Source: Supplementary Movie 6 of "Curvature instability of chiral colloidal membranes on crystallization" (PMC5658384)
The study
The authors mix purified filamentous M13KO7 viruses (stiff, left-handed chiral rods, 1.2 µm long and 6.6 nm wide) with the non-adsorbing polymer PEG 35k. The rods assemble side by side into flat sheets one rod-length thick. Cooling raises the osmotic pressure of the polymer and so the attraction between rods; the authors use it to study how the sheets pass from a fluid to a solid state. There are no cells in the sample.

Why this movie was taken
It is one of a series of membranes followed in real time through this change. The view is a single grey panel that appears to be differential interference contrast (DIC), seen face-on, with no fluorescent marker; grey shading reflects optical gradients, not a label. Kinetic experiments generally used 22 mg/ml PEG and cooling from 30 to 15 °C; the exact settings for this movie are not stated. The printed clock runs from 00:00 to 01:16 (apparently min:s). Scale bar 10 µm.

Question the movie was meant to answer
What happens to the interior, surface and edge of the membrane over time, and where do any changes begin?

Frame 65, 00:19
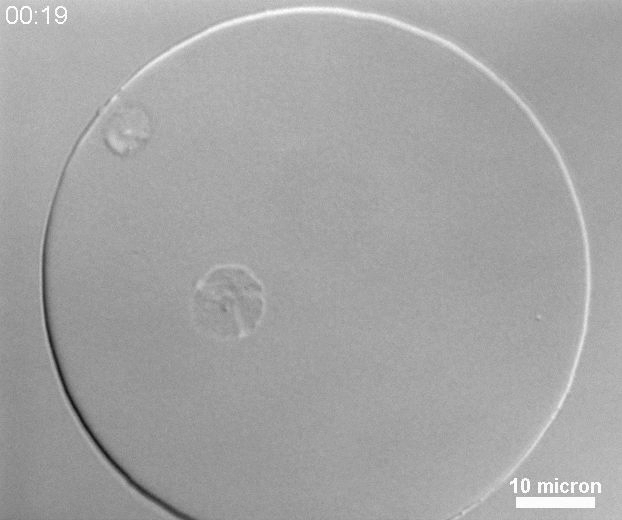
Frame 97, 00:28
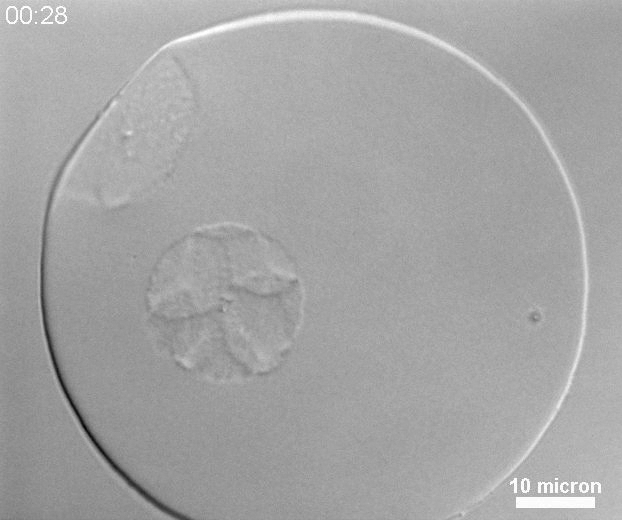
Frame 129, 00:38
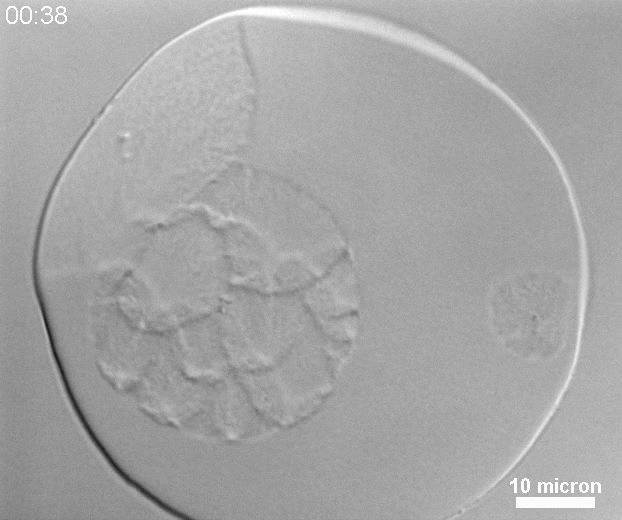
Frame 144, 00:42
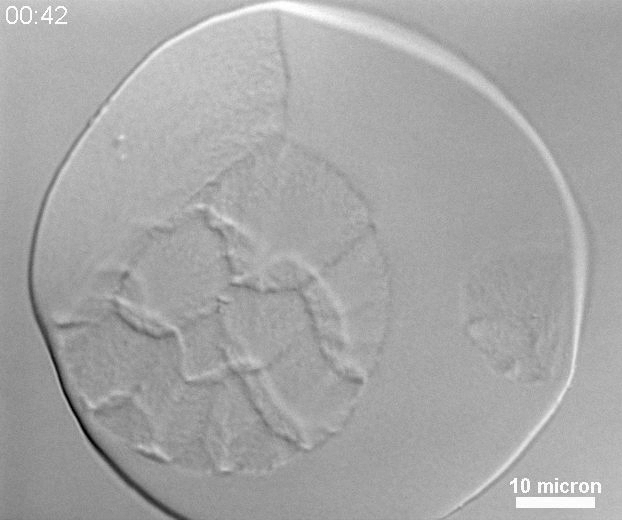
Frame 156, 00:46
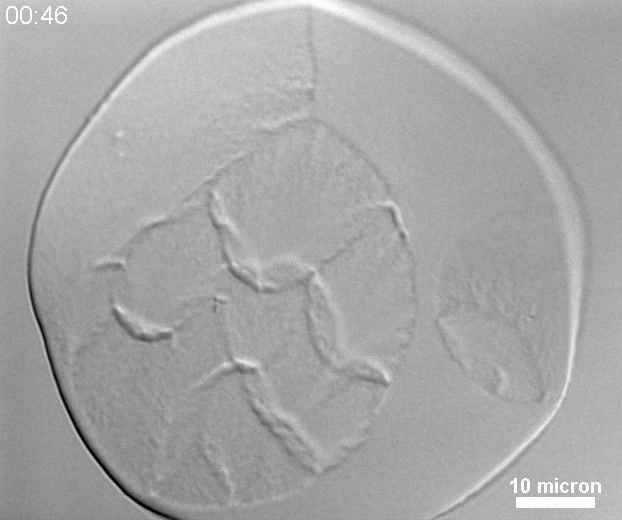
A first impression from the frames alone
Ridges form while a domain is ringed by fluid and are lost after it gains a rim or solid contact, in all three domains. Seen: the second domain has strong internal radial relief at 00:19, reaches the rim at about 00:20–00:22, and by 00:26 holds only fine texture. The first domain stays enclosed longest and builds the densest ridge network. It loses the rim-side part within a few seconds of touching the rim at 00:42. The third is rough when enclosed, turns into a smoother lens plus rough part once on the rim, and loses its sharp lens outline after meeting the first. Known: chiral rods cannot twist inside a flat layer, and in fluid membranes twist is expelled to the edge. Inference: a solid island inside fluid traps twist or height offset as ridges, and an open boundary is an exit. The notes treat these events one by one. The repeated order across three domains is the stronger clue, although some first-domain ridges survive contact.

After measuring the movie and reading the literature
Ridge networks fade after touching the rim
In three of three solid islands of virus rods that had a clear ridge network and reached the rim of their sheet, the ridges largely faded around or after contact, as the source paper already reports, but smoother islands did not follow this order and contact with another solid did not remove the network in the two islands where this could be checked.

As these virus-rod sheets freeze, solid islands grow inside a fluid sheet. The first reader proposed that ridges form while an island is ringed by fluid and go once it meets the rim or another solid, in all three islands. The missing tests come first: DIC cannot map rod tilt and nuclei could not be placed, so cause is untested. The spatial test I could run, time of loss against distance from the rim-contact point, did not give an ordered spread.

What survives is narrow. Three of three islands with a clear ridge network that reached the rim lost most of it around or after contact. In this movie's first island the rim-side sector fell from 41% to 26% of pixels between frames 140 and 156 and to 8.5% by frame 196, while the away sector held at about 30-32% until frame 164. In Movie 2 ridges fell from 24% to 2% in about five seconds, starting within about a second of first contact, on that side first. In Movie 4 they fell from 56% to 3%, although both halves fell together and the decline began at or just before contact.

The wider claim fails. Of ten islands that reached the rim in five chiral movies, four fit, two are confounded by the growth front, three go against it and one had nothing to lose. Here the third island was almost smooth before the rim (2.6-3.8%) and rougher after it (12%). Two Movie 7 islands also smoothed before reaching the rim and roughened after. The second island's fall began before contact. Two enclosed islands stayed smooth, so enclosure is not enough to make ridges.

Contact with another solid did not clear the network in two of two islands: the first here, and an interior island in Movie 7 that still had 35% at frame 245. I no longer say such contact strengthens ridges, because every sector of the first island rose together. Against this, two finely textured islands did become smoother around solid contact: the second island here (28% to 10.5%, frames 125-140) and Movie 7's top island, which began earlier.

The source paper reports the main event and explains it: a grain at the edge has lower chiral energy and takes over its neighbours, mismatch between nuclei leaves ridges behind, and nearly achiral sheets stay flat. I found only fine texture, up to 5% of pixels, in the achiral movie. What is left as new is a small domain-by-domain count with exceptions. Interest is low.

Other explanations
(1) Fixed age or temperature: first-domain sectors diverge in the same frames and ages differ (about 7 s second, over 30 s first), against; but domains going smooth before rim contact (Movie 7 left, top) show that contact is not the only cause; 15%. (2) Front and nucleus counted as ridges: true for much of the second, third, Movie 5 left and Movie 7 early signals. (3) Focus loss or buckling: rim and speck stable to f160; may contribute after about f175 and to the second domain's later fall; 10%. (4) Any contact, rim or solid, is an exit: not supported for networks (0 of 2), not excluded for fine texture (2 of 5 others fell). (5) Fluid enclosure alone makes ridges: against, Movie 6 third and Movie 7 right are enclosed yet smooth (2.6-3.8%; 0.5% at f116). (6) Mechanical release by rim kinking, without twist: not excluded; 15-20%.

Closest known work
PMC5658384 (source, opened and read): same event, sequence and mechanism, shown for one nucleus and extended in words to several. Left over: the domain-by-domain count, including the exceptions. PMC4927585 (filamentous phage review, opened, one passage): chiral membrane-mediated repulsion; no solid ridges in what I read. PMC11043355 (abstract only): 2D crystals in fluid vesicle membranes; bending without chirality. PMC8155009 (abstract only): field-cycled annealing of colloidal monolayers.

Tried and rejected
Fixed discs alone (front passage inflates them, a check vs 19). A spread outward from the rim-contact point in the first domain: half-times not ordered, so I withdrew 'loss spreads inward'. Rim-first order in Movie 4: not found in a small disc at the nucleus. Ridge strengthening caused by solid contact: withdrawn, all sectors rose, and Movie 7's interior first fell from 42% to 23% (f86-106) as the front passed. A dip at f103-116 in all first-domain sectors starts before solid contact and is unexplained. Front radii were hand-read; contact times are good to about 2-4 frames; solid contact between Movie 5's two domains was not scored; DIC contrast depends on direction.

